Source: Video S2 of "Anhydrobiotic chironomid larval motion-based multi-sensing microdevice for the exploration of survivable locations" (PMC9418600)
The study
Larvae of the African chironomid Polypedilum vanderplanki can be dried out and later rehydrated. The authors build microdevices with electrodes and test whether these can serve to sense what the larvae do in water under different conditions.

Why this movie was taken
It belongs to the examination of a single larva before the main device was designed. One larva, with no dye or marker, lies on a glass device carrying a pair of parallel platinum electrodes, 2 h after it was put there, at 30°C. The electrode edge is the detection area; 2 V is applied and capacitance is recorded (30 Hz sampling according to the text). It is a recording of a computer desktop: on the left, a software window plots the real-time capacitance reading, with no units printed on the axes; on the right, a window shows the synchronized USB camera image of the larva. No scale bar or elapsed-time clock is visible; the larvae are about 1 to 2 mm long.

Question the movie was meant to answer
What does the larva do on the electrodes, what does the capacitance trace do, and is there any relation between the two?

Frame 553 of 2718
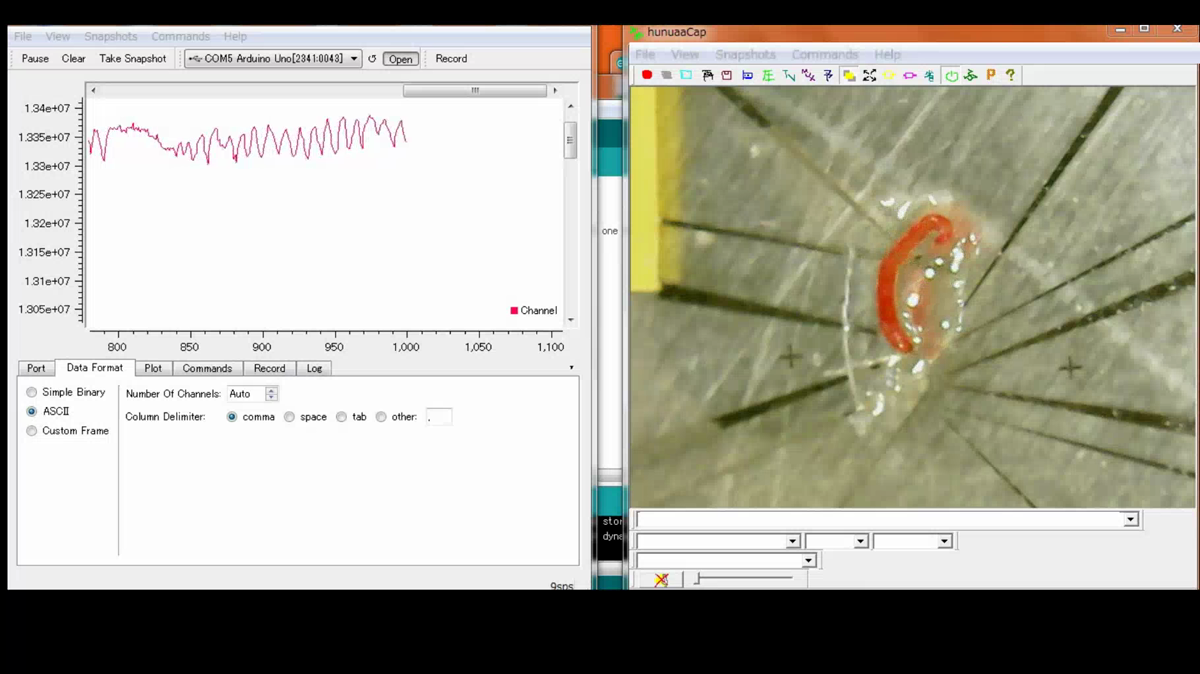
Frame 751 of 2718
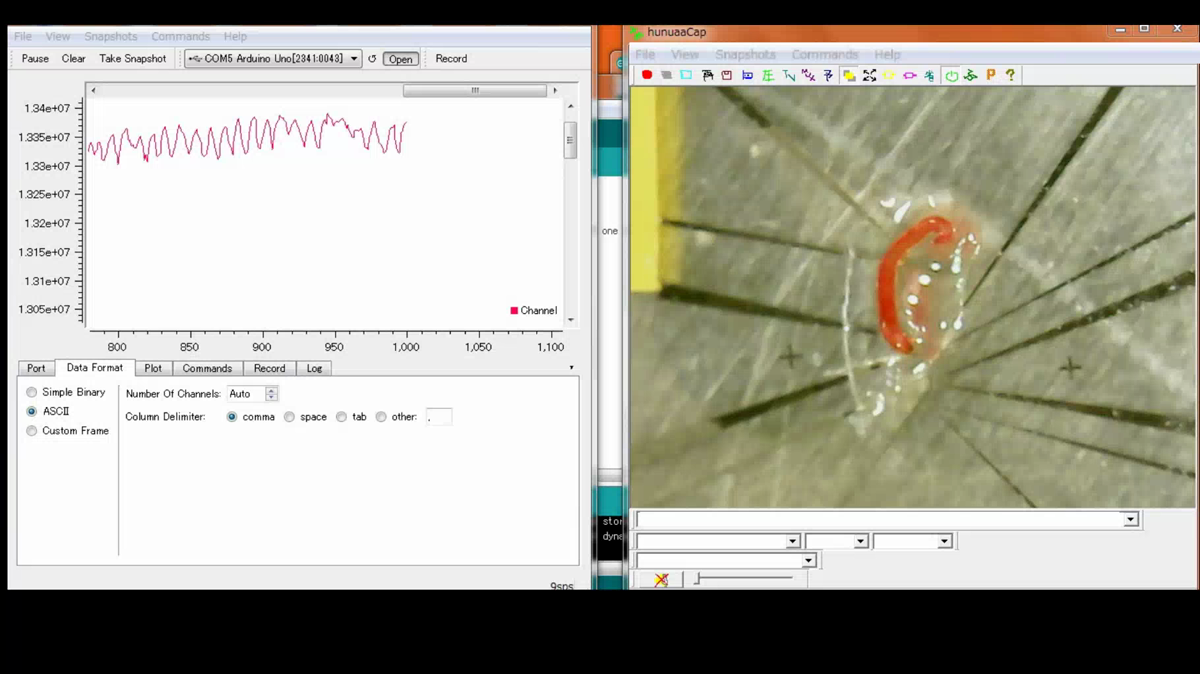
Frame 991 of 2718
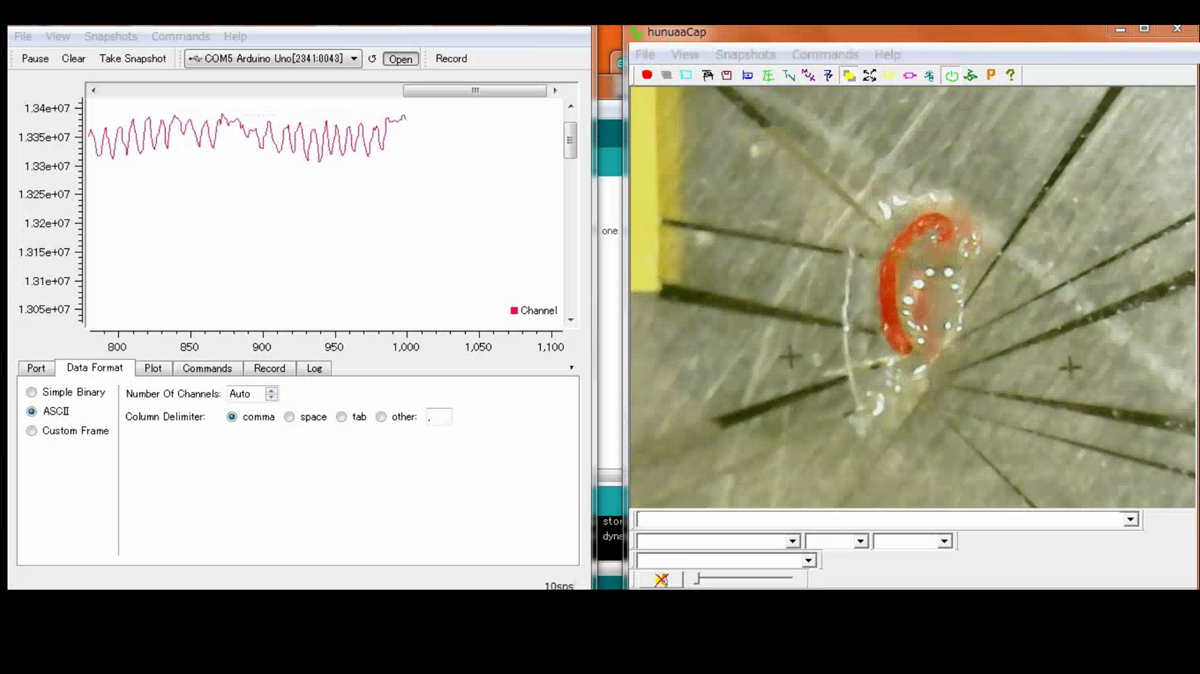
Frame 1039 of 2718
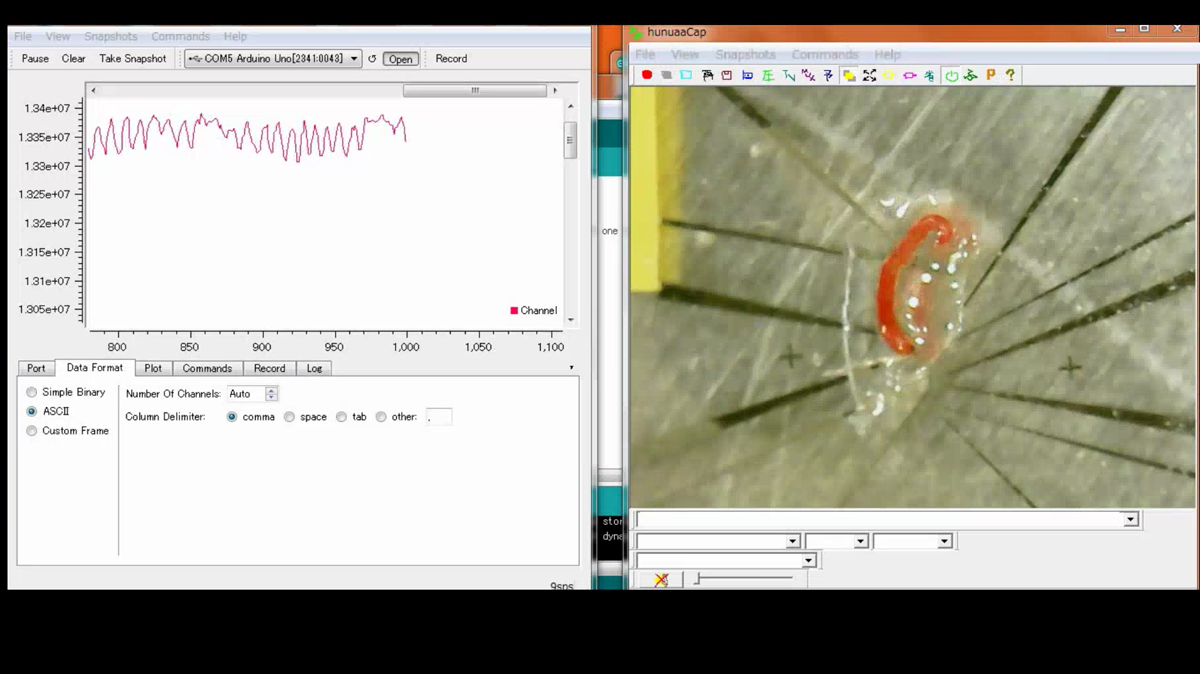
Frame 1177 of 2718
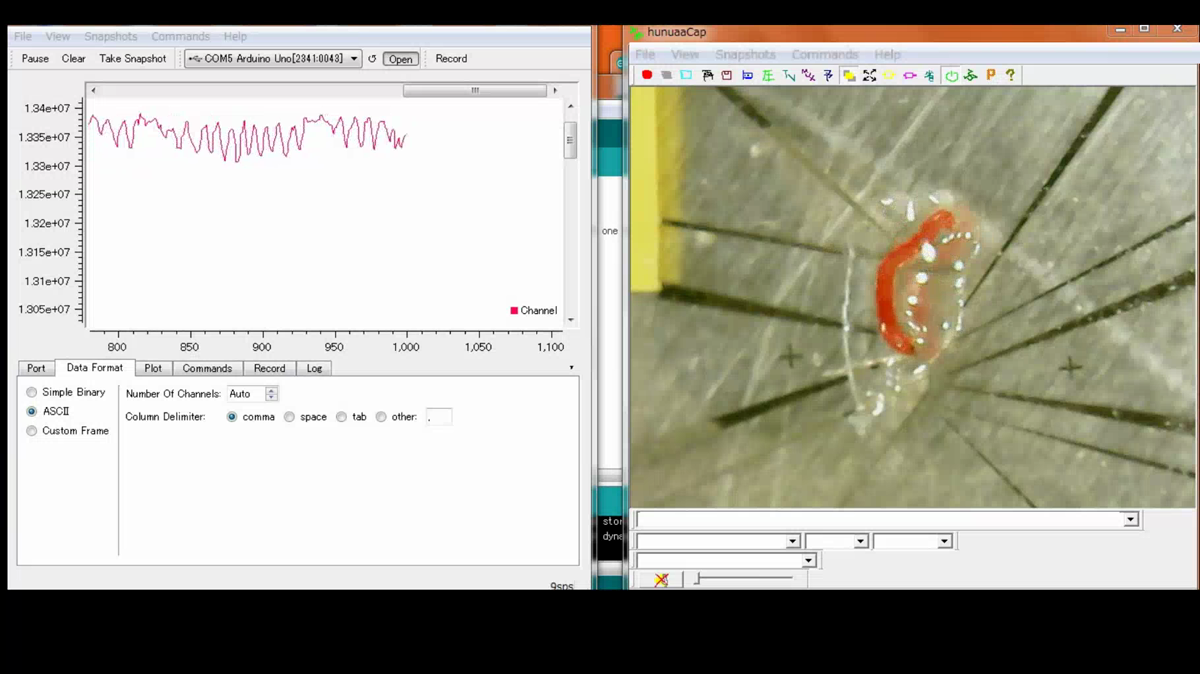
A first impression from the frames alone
The reading has a nearly fixed ceiling and a wandering floor. From about frame 465 the outward peaks of the wave and the rest plateaus (near frames 620, 991, 1318, 2093 and 2503) reach almost the same level, about 1.338-1.3395e7. The troughs wander from about 1.331e7 near frame 930 to about 1.3345e7 in later bouts. Simple baseline drift would move both edges together. The outward swing may therefore end at a stop, such as body contact with the electrode, the water edge or a fully relaxed curve, while inward strokes are graded by muscle drive. The 'slow upward drift' then looks mostly like an early rise of the ceiling (the plateau just before the movie was about 1.337e7) plus changing stroke depth.

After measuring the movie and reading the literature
No fixed ceiling; both edges rise together
When the scrolling sensor trace of one wriggling midge larva is rebuilt cycle by cycle, the tops and bottoms of the wave rise together and vary by similar amounts, so the suggested fixed ceiling is not there, although the sensor may respond less to the very largest outward swings.

The larva lies bent on the glass and beats about once every 27 frames. The reading rises when the body behind the hooked end swings outward (r=0.79-0.89 within segments), the relation the paper plots in Fig. 2I. The proposal was that the outward end is pinned near a fixed level while the inward end wanders.

Three deciding tests cannot be run: there is no larva-free capacitance trace, no deeper-water run and no second larva. None of the four other movies plots capacitance.

I rebuilt the scrolling plot into one record and measured each cycle. Only 43 of 65 peaks fall in the claimed band, and none of ten in frames 640-940, where the whole wave sits lower. Peaks and troughs have similar spread (SD 0.00090 and 0.00110e7; ratio 0.82, CI 0.72-1.02) and rise at the same rate. This is what the first reader said a baseline drift would do. Peaks may be modestly tighter, and have the lower SD in five of six bouts, but the contrast is not significant (p=0.057 within bouts, 0.21 after trimming).

The body is not stopped at its rest position: 20 of 51 late outward maxima pass it clearly. Peaks with such swings read higher than the others in four of four segments.

Some results go against a simple linear signal. Among swings beyond rest, larger ones do not read higher, and a bend at the outer end improves the fit in frames 980-2000. The same bend worsens the fit in 2000-2708, and an inner-end bend does better in two of four segments. Mild outward saturation is therefore possible but unproven, and its cause (sensor region, contact, or timing error) is untested.

The shared level of the five rest plateaus, 1.3378-1.3385e7, is real. It probably reflects a repeated rest posture, because four of five rests fall within 0.14 px (inference). About two thirds of the slow rise remains at equal displacement of the tracked stretch; warming, evaporation, electronics and unseen larval change cannot be separated.

The paper already labels high plateau and deep trough as contact and detachment, and its supplements add no capacitance data. The nearest other paper opened concerns droplets. Verdict: plateaus confirmed, fixed ceiling not, and nothing firm is left as new.

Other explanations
1. Saturation at the outward end, from the sensor or contact with the electrode (about 18%). For: no gain in reading among swings beyond rest; outer bend in two or three of four segments. Against: absent in 2000-2708; peaks beyond rest still read higher than the rest; both edges drift alike; flattening also occurs at the inner end. A hard stop of the body at rest level is contradicted by overshoot.
2. Pure electronic, thermal or evaporative baseline drift (about 11%). For: equal slopes of both edges; rise at fixed displacement. Against: stepwise between bouts; the outline also moves outward (0.95 px outer, 0.76 px inner per 1000 frames). No larva-free trace exists to test it.
3. Converter or display clipping (about 1%). Against: the plot extends above 1.34e7 and peaks reach 1.3397e7; if counts are 24-bit over +/-4.096 pF (my assumption, giving the paper's about 2.4 pF), readings are far below full scale.

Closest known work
PMC9418600 (source, opened): same larval set-up, position-capacitance relation and contact/detach labels; does not analyse edges, drift or flattening. PMC4367328 (passages opened): capacitance falls with length of an oil droplet relative to the effective sensing length of insulated electrodes; a physical analogue for a sensor with a limited sensing region, no animal. PMC8533872 (not opened, abstract only): coplanar-electrode signals depend on particle position. PMC9675818 (not opened, abstract only): chironomid body movement makes a respiratory current in tubes, no electrical record. Searches 28-30 and 33-35 found no paper on a ceiling or floor in a larval capacitance record. Nothing firm is left as new; the cycle-by-cycle edge analysis is a negative result.

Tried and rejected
Integer-pixel stitching replaced by multi-reference sub-pixel stitching. High-pass correlations by row and lag located the coupled stretch of body. Multi-row prediction (cross-validated r=0.85 with time term) fell short at the top (predicted 1.33854, actual 1.33825e7) and less so at bottom (1.33386, 1.33419e7), ambiguous between saturation and shrinkage. Camera drift at most 0.05 px. At frame-sampled maxima after 980 reading and displacement correlated only 0.21 (p=0.15), against 0.60 for minima; full-resolution peaks gave 0.65. Matching Fig. 2I to the movie failed its reversed-time control.

